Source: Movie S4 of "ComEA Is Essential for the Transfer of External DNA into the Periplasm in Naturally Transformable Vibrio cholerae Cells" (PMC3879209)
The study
The authors use live-cell fluorescence microscopy, mutants, DNA uptake assays and structural modelling to ask what ComEA, a protein whose homologs bind DNA in vitro, does when competent V. cholerae cells are given external DNA.

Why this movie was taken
It is the counterpart, in a strain lacking ComEC (the inner membrane DNA transporter; ΔcomEC), of time-lapse movies of bacteria that have ComEC. Competence-induced bacteria make ComEA fused to the red fluorescent protein mCherry. They were mixed with external DNA, mounted on an agarose pad and imaged immediately. Only the red channel (ComEA-mCherry) is shown; the added DNA is not visible in this channel. Single panel, wide-field fluorescence, one image every 2 min, 19 frames; the printed clock (min:s) runs from 00:00 to 36:00. No scale bar is visible in the first and last frames, and the pixel size is not stated.

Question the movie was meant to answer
In cells without ComEC, how is ComEA-mCherry distributed within the cell after external DNA is added, and does that distribution change over time?

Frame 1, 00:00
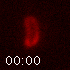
A single competent *Vibrio cholerae* cell holds its ComEA-mCherry mainly around its edge, as expected for a protein in the periplasm, the thin space between the outer and inner membranes. From other work, a type IV pilus is thought to retract and help bring double-stranded DNA through the PilQ secretin in the outer membrane. ComEA probably binds that DNA in the periplasm, and ComEC then passes one strand across the inner membrane into the cytoplasm. This cell lacks ComEC, so DNA could enter the periplasm but should have no route onward. The movie therefore asks whether ComEA redistributes when inner membrane transport is blocked, which would place any redistribution upstream of ComEC.

At this first time point ComEA-mCherry lines the whole rod, with a dimmer interior best seen near one pole, where the signal follows the envelope as a U. It is already uneven: that pole and the adjoining flank are brighter than the opposite half, but no compact focus has formed. The bias could be early gathering on incoming DNA, since mixing and mounting preceded the first image, or simply uneven periplasmic width or cell tilt. With the DNA unseen, one frame cannot separate these.

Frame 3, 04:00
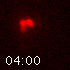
ComEA-mCherry has abruptly gathered into two compact foci near one end of the cell, one on each flank, and nearly emptied from the rest of the envelope. It still lined the whole rod at 02:00, so most of the move took under two minutes. A freely diffusing periplasmic protein could cross a micrometre-scale cell well within that time, so capture is enough to explain it: DNA probably entered through the outer membrane, and ComEA bound it and became trapped. Such binding could also stop the DNA slipping back out. The short tail along one flank may be ComEA on DNA spreading through the periplasm. Two foci could mean two entry sites or one DNA mass around the envelope.

Because this cell lacks ComEC, the gathering does not need inner membrane transport. The foci lie toward the initially dimmer end, so the early bias was probably not their precursor. With DNA unseen, fusion aggregation or periplasmic swelling remains possible.

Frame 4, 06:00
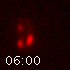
ComEA-mCherry stays clustered, but its clusters are not anchored. Both foci near one end have gone, and most of the protein now sits in the other half of the cell, in an elongated bright focus on one flank and a dimmer one opposite, with a third, faint patch left on that dimmer flank nearer the old site. If ComEA is bound to DNA, the DNA is probably mobile in the periplasm, sliding or re-spreading around the cell body. Alternatively, ComEA let go and was recaptured on other DNA; two-minute sampling cannot tell these apart, nor fully exclude the cell turning over.

A rigid aggregate, or ComEA held at one fixed entry site, fits this less well, though shifting periplasmic pockets remain possible. The foci are less bright than before, but the cell's total visible signal is about the same as at 04:00. ComEA has therefore mostly been shared among more sites and the rim, with no visible loss, although clipping of the brightest foci at 04:00 hides part of the comparison. Without ComEC, inner membrane transport cannot be driving this movement.

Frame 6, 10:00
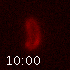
ComEA-mCherry has let go of its clusters, or the clusters have loosened, and the protein is spread around the whole envelope again. Most of this happened by 08:00, when the foci had given way to a dim rim with a few broad patches. Two of those patches lie on the concave flank close to sites that held clusters at 06:00, so protein seems to drain from clusters where they sit. By 10:00 the patches have blurred into a nearly continuous outline, slightly brighter around one pole and the flank beside it. The rim is dim because the protein is spread out: total signal is no lower than at 04:00 or 06:00 and only about a tenth below 00:00, leaving little room for bleaching.

Gathering is therefore reversible within about two minutes, which argues against a stable fusion aggregate. In a cell with ComEC, this dispersal might be read as DNA leaving for the cytoplasm, but that route is missing here. More probably, the DNA slipped back out, was cut by nucleases, or uncoiled through the periplasm with ComEA still bound; with DNA unseen, these look alike. Transient periplasmic pockets that refilled remain possible. Softer focus at 10:00 may exaggerate the evenness, but the rim was already restored at 08:00.

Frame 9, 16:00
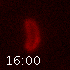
ComEA-mCherry stays spread around the envelope for these six minutes, and no compact focus reappears. The protein is modestly richer along one stretch of the outer, convex flank in every frame, at up to about 1.3 times the cell average and most clearly at 12:00. The nearby pole is more variable, dim at 12:00 and brighter by 16:00. The same flank was already the richer one at 00:00 and 02:00, before any cluster formed, and the enrichment never empties the rest of the envelope as the earlier gathering did. A standing feature, such as a wider periplasm or a slight tilt of the cell, therefore explains it at least as well as small amounts of ComEA held on DNA.

The dispersed state lasts, rather than being a brief pause between captures. Either little DNA now lies in the periplasm to hold ComEA in one place, or DNA has spread so widely that bound ComEA looks free; its distribution alone cannot distinguish these. Total signal stays within several per cent over this interval, so ComEA-mCherry is neither being lost nor bleaching away measurably.

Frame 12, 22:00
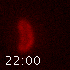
ComEA-mCherry remains dispersed through the periplasm, with no new focus in any frame from 16:00 to 22:00, so the spread state has now lasted about 14 minutes, against a clustered phase of only a few. Meanwhile the cell's total signal rises by about a fifth, without the cell lengthening measurably. The cell is probably still making and exporting ComEA-mCherry, or earlier-made mCherry is maturing, though a change in focus or illumination could contribute. Either way the fusion is not being lost, and a new gathering would have been seen if it lasted beyond the two-minute sampling.

ComEA stays modestly richer along the same stretch of the convex flank and, variably, around the adjoining pole. Because this bias has kept to one region through the dispersed frames, cell tilt or a wider periplasm there is a likely explanation, though a small pool held on residual DNA is possible. Without ComEC, this cell shows both states, so neither one reports whether DNA has reached the cytoplasm. Why capture has not recurred is unclear: perhaps little DNA is within reach, or the pilus is not bringing any in.

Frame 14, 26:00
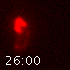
ComEA-mCherry has gathered again, so this cell can repeat the redistribution without ComEC. At 24:00 the protein still lined the whole envelope; by 26:00 most of it forms a very bright cap at one pole, with two arms reaching unequally along the flanks. This is the same end of the cell where the first gathering appeared at 04:00. The rest of the envelope has dimmed sharply, keeping only a weak trace toward the far pole. Total visible signal, which had risen up to 24:00, hardly changes as the cap forms, which points to existing protein being drawn in rather than new synthesis. Display saturation hides the cap's internal detail and true brightness.

Probably a new stretch of DNA has entered the periplasm and trapped the ComEA that diffused into it. The return to one end could mean that DNA enters there preferentially, or that the envelope at this pole favours clustering; two events could also coincide by chance. Such rapid recruitment suggests that much of the dispersed ComEA was mobile, which makes long-lasting binding to widely spread DNA less likely, though that DNA could have recompacted. The mild earlier bias lay toward the opposite pole, so it was probably not a precursor. Because DNA and cell outline are unseen, a periplasmic space opening at the pole, as in plasmolysis, remains possible.

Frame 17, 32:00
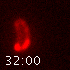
ComEA-mCherry stays captured but shifts from one pole to the other. At 28:00 the polar cap has split into three compact foci, one farther down the convex flank. By 30:00 ComEA forms an arch around that pole, while two smaller foci have brightened at the other end. By 32:00 those sites hold most of the protein, the original pole has lost its clusters, and a dim rim has returned along the rest of the envelope. This repeats the first episode: from 04:00 to 06:00 the protein also left this pole for the other half, with one cluster on each flank there. The second transfer is slower, taking about six minutes rather than two.

Because both ends are occupied at 30:00, and the cell keeps its curve, this is not the cell turning over. Either DNA slid or unravelled along the periplasm, carrying ComEA, or ComEA let go and was recaptured on DNA at the other end. The returning rim suggests some protein was released, but does not settle this. A faint trace already lay at the far pole at 26:00, so a little bound DNA there may have seeded the new focus. The repeated order would fit DNA entering near one pole and then spreading, but also periplasmic pockets that open at preferred places. None of this needs ComEC.

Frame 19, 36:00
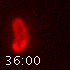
ComEA-mCherry largely disperses, then partly regathers near the same pole. By 34:00 the focus at the concave-side corner of that pole has gone, the convex-flank focus has shrunk, and the rim has refilled around the whole cell. By 36:00 both foci are back close to their 32:00 sites, but weaker, with plenty of protein still along the envelope.

Return to the same sites suggests that something there persists while ComEA comes and goes: probably DNA still lodged in the periplasm, with the remaining flank focus marking part of it. New DNA could also explain it, as could a local periplasmic pocket, since this region was mildly enriched even in the dispersed frames.

The cell's total ComEA-mCherry signal has kept rising and is now about twice that at 16:00, while its length has hardly changed. Saturated foci make this a minimum. The rise was steady through dispersed and clustered frames, so it does not come from gathering itself; continued synthesis or mCherry maturation is probable.

Over 36 minutes, this cell's ComEA switched repeatedly between envelope-wide and clustered states. Gathering, moving and dispersing therefore do not require ComEC, though one cell with unseen DNA cannot prove DNA capture.

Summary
In competent *Vibrio cholerae*, ComEA sits in the periplasm. From other work, a type IV pilus and the PilQ secretin are thought to bring DNA across the outer membrane, ComEA binds it there, and ComEC passes one strand into the cytoplasm. Without ComEC, that last step is blocked.

This cell's ComEA-mCherry lined the whole envelope at 00:00–02:00, unevenly. By 04:00 it had gathered into two foci near one end, and by 06:00 most had moved to the other half. It was mostly back around the envelope by 08:00 and stayed spread through 24:00. By 26:00 it had collapsed into a cap at the same pole as the first gathering, and this split by 28:00. Both ends held clusters at 30:00, and the opposite pole held most of the protein by 32:00. It largely dispersed at 34:00 and partly regathered at 36:00. Total signal was roughly steady until about 14:00, then about doubled.

Mobile ComEA being trapped by periplasmic DNA and later released is probably the cause, but no frame shows the DNA. In gonococci, the related ComE-mCherry gathers at foci of imported labelled DNA (PMC3999279), which supports this reading by analogy.

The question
In this cell without ComEC, ComEA-mCherry is distributed in two ways, and it switches between them repeatedly. It lines the envelope at 00:00–02:00 and from 08:00 to 24:00, with a few patches left at 08:00. It is concentrated in foci or a polar cap at 04:00–06:00 and 26:00–32:00, and is mixed at 34:00–36:00. Large changes occur within one two-minute interval.

The movie answers the descriptive question clearly for this cell: the distribution changes, and neither clustering, relocation nor dispersal requires ComEC. The companion two-minute movie of a cell with ComEC looks alike: an even envelope until 02:00, a focus near one end by 04:00, most protein at the other end by 08:00–10:00, and dispersal by about 14:00. It ends at 22:00, before this cell's second gathering, so it cannot show whether recurrence depends on losing ComEC. The movie answers only partly for the strain, since one cell is shown. It does not show that DNA causes the change, because DNA is unseen and there is no DNA-free control here.

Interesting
1. ComEA foci often lie in pairs on opposite flanks, as at 04:00, 06:00 and 36:00, and both gatherings began at one pole before shifting to the other. The pair could be one ring or DNA mass wrapping the cell, seen edge-on, or two separate sites; the order could reflect a preferred entry site, a preferred periplasmic pocket, or chance. Low confidence. Three-dimensional or super-resolution imaging with labelled DNA, over many cells, would distinguish them.

2. ComEA clusters disperse although the route into the cytoplasm is missing. DNA could be leaving through the outer membrane, being cut by nucleases, or uncoiling, or a periplasmic pocket could be closing. In gonococci, turnover of periplasmic DNA is also independent of the inner membrane channel, yet ComE foci there can stay stable for tens of minutes (PMC3999279). The dispersal is clear; its cause is uncertain. Two-colour imaging of ComEA and labelled DNA, with periplasmic mCherry alone, a ComEA unable to bind DNA, and nuclease mutants, would separate these.

3. The cell's total ComEA-mCherry signal about doubles between 14:00–16:00 and 36:00, despite repeated exposure and with no measurable change in cell length. Clipping of bright foci makes this a minimum. The cell may still be making ComEA-mCherry, or earlier-made mCherry may be maturing; drifting focus or illumination is less likely but not excluded. The rise is clear; its cause is uncertain. More ComEA could make later clusters brighter. Unsaturated raw images, with and without a translation inhibitor, would test this.

